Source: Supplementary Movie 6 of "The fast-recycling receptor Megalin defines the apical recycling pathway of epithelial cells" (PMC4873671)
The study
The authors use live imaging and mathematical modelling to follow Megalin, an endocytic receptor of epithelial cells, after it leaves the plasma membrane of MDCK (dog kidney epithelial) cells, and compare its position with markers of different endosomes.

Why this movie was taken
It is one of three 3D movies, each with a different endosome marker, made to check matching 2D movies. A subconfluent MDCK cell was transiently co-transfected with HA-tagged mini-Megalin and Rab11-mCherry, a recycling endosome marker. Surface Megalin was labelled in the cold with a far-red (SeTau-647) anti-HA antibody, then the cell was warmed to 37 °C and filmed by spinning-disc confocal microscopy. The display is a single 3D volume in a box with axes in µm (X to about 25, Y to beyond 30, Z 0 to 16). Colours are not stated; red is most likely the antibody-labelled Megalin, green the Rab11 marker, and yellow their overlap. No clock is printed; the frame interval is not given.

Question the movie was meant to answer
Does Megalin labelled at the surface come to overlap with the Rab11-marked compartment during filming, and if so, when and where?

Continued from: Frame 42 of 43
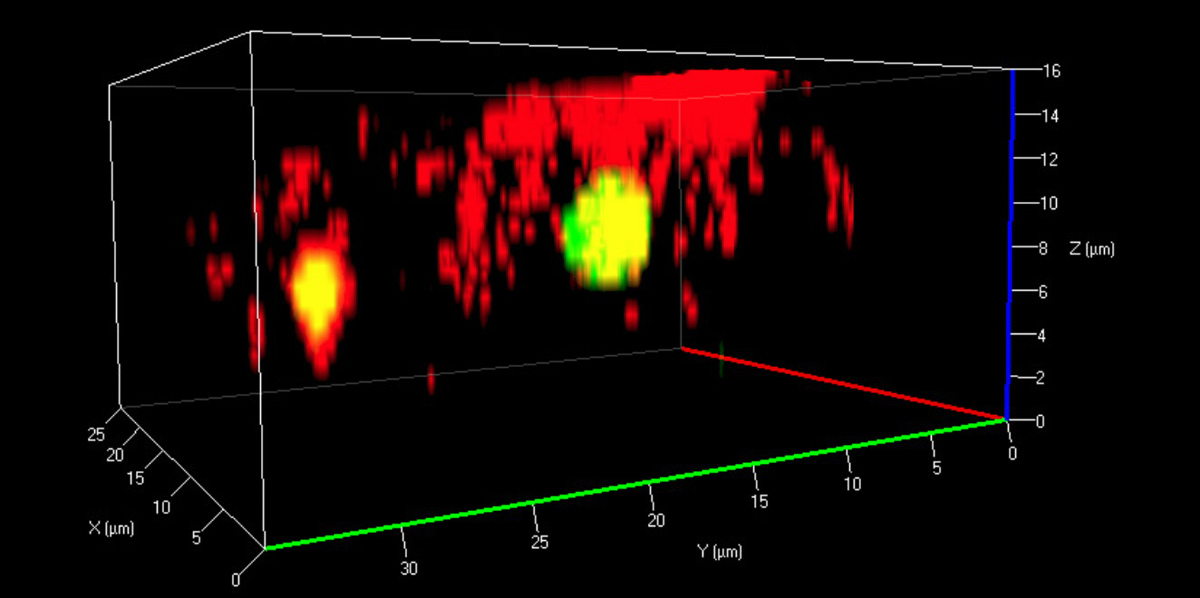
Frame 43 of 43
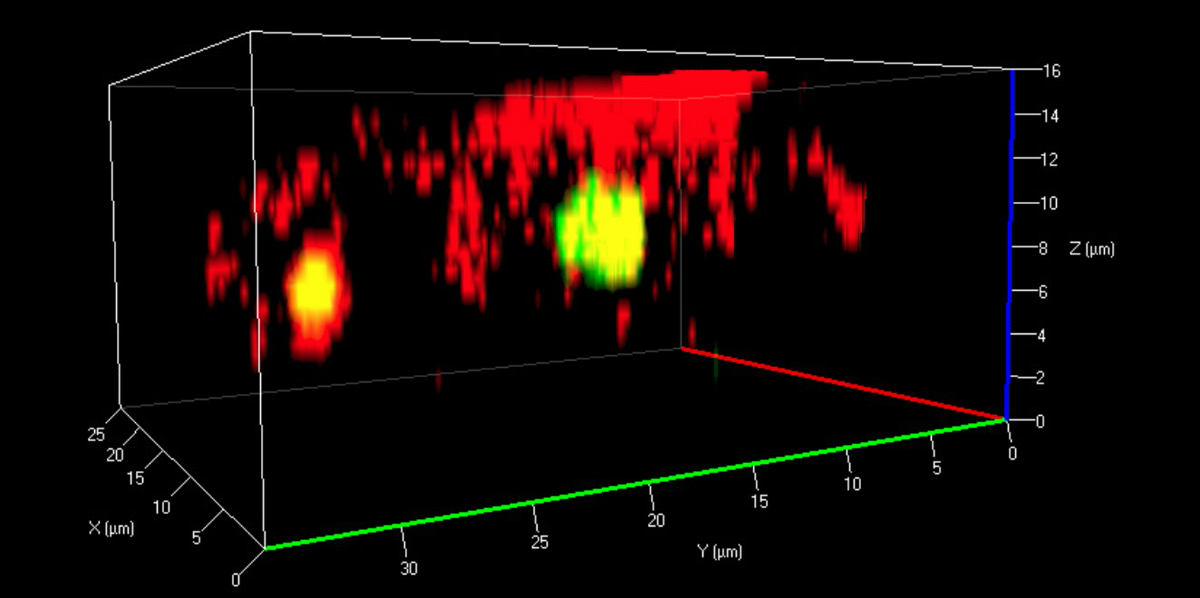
Megalin remains in both Rab11 compartments in this last frame, with no new step, consistent with a receptor load kept up by continuing arrival and departure. The larger mass still overlaps through most of its depth, although Rab11 alone reappears as streaks near its top and base; a change this small is within the earlier fluctuations. A Megalin column joins its top to the cap, so blur could contribute there but hardly lower down.

The smaller mass keeps its Megalin shell, but the tail toward the cell base has shortened and blunted, so it was probably a passing cluster of carriers rather than a lasting export route.

The cap is still substantial, and Megalin spots beyond its far end now form a denser streak, perhaps peripheral endosomes or membrane. Surface-labelled Megalin thus ends the movie in three places: at the surface, in Rab11-negative spots and overlapping Rab11.

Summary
Mini-Megalin is an endocytic receptor. Other work suggests it enters through clathrin-coated pits and early endosomes, then largely recycles to the membrane, partly through Rab11 compartments (PMC9668066). Warming released one antibody-labelled surface cohort. This movie has no clock, but the paper's 2D Rab11 movie of the same field matches it frame for frame and advances about 61 s per frame, so filming lasted about 43 minutes.

The field holds neighbouring cells, one Rab11 mass on each side of a shared border. At frame 1 Megalin formed a cap over both masses, overlapping mainly where their tops met it. By frame 9 (8 min) the cap above the smaller mass had broken up, and overlap appeared inside that mass, below a gap. By frame 18 (17 min) overlap covered about two-thirds of it, while Rab11-negative Megalin spots, probably early endosomes, had multiplied deep in the cytoplasm. The larger mass lagged, then rose gradually with small dips: a fifth at frame 18, half by frame 24 (23 min), three-quarters from about frame 34 and four-fifths at the end. From about frame 25 Megalin also gathered near the cell border. At frame 43 both masses retained Megalin, and the smaller had a Megalin shell. A substantial surface pool remained, consistent with ongoing internalisation and recycling, though neither flux was measured.

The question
Yes. Surface-labelled Megalin comes to overlap the Rab11 compartment during filming. Convincing overlap begins around frame 9 (8 min) in the smaller mass, covers about two-thirds by frame 18 (17 min) and nearly all of it from about frame 34 (34 min). In the larger mass it starts around frame 19 (18 min), reaches half by frame 24 and is lasting thereafter. Frame 1 overlap at the mass tops is probably blur from the cap, since the 2D plane shows none. The place is clear: the two compact masses, with only brief encounters at peripheral Rab11 carriers. The 2D movie shows the same overlap in a plane below the cap, so projection does not create it. A saturated display, and Rab11 signal that shrinks, probably partly by bleaching, still prevent measuring amounts or proving that both proteins share membranes.

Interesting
The smaller Rab11 mass fills first, as the cap above it thins. The two masses lie in neighbouring cells, so this is a difference between cells rather than local feeding of the nearest compartment. The larger mass simply has more Rab11 to fill: its overlapping area exceeds the smaller one's from about frame 19. Different receptor or Rab11 expression, or endocytic rate, could also explain it. I am confident of the order, not the cause. Many cells, with calibrated expression of both proteins, would test this.

A Megalin shell surrounds the smaller mass's Rab11 core from about frame 39. It is present in a single plane, so blur is not its main cause, but it appears as the visible Rab11 core shrinks. Early endosomes may cluster there, or recycling carriers may leave. Confidence is moderate that the shell exists and low about its identity. Super-resolution imaging with EEA1 and Rab11, or repetition with a more stable fluorophore, would help.

The dense cap over the larger mass's cell persists while the cap over its neighbour thins. Megalin may be held in microvilli there, internalised slowly or replenished by recycling. The asymmetry is clear, its cause uncertain, and both cell movement and clipping at the top of the volume affect the late loss. Clathrin imaging, acute dynamin inhibition and acid-stripping of surface antibody could separate retention from recycling.

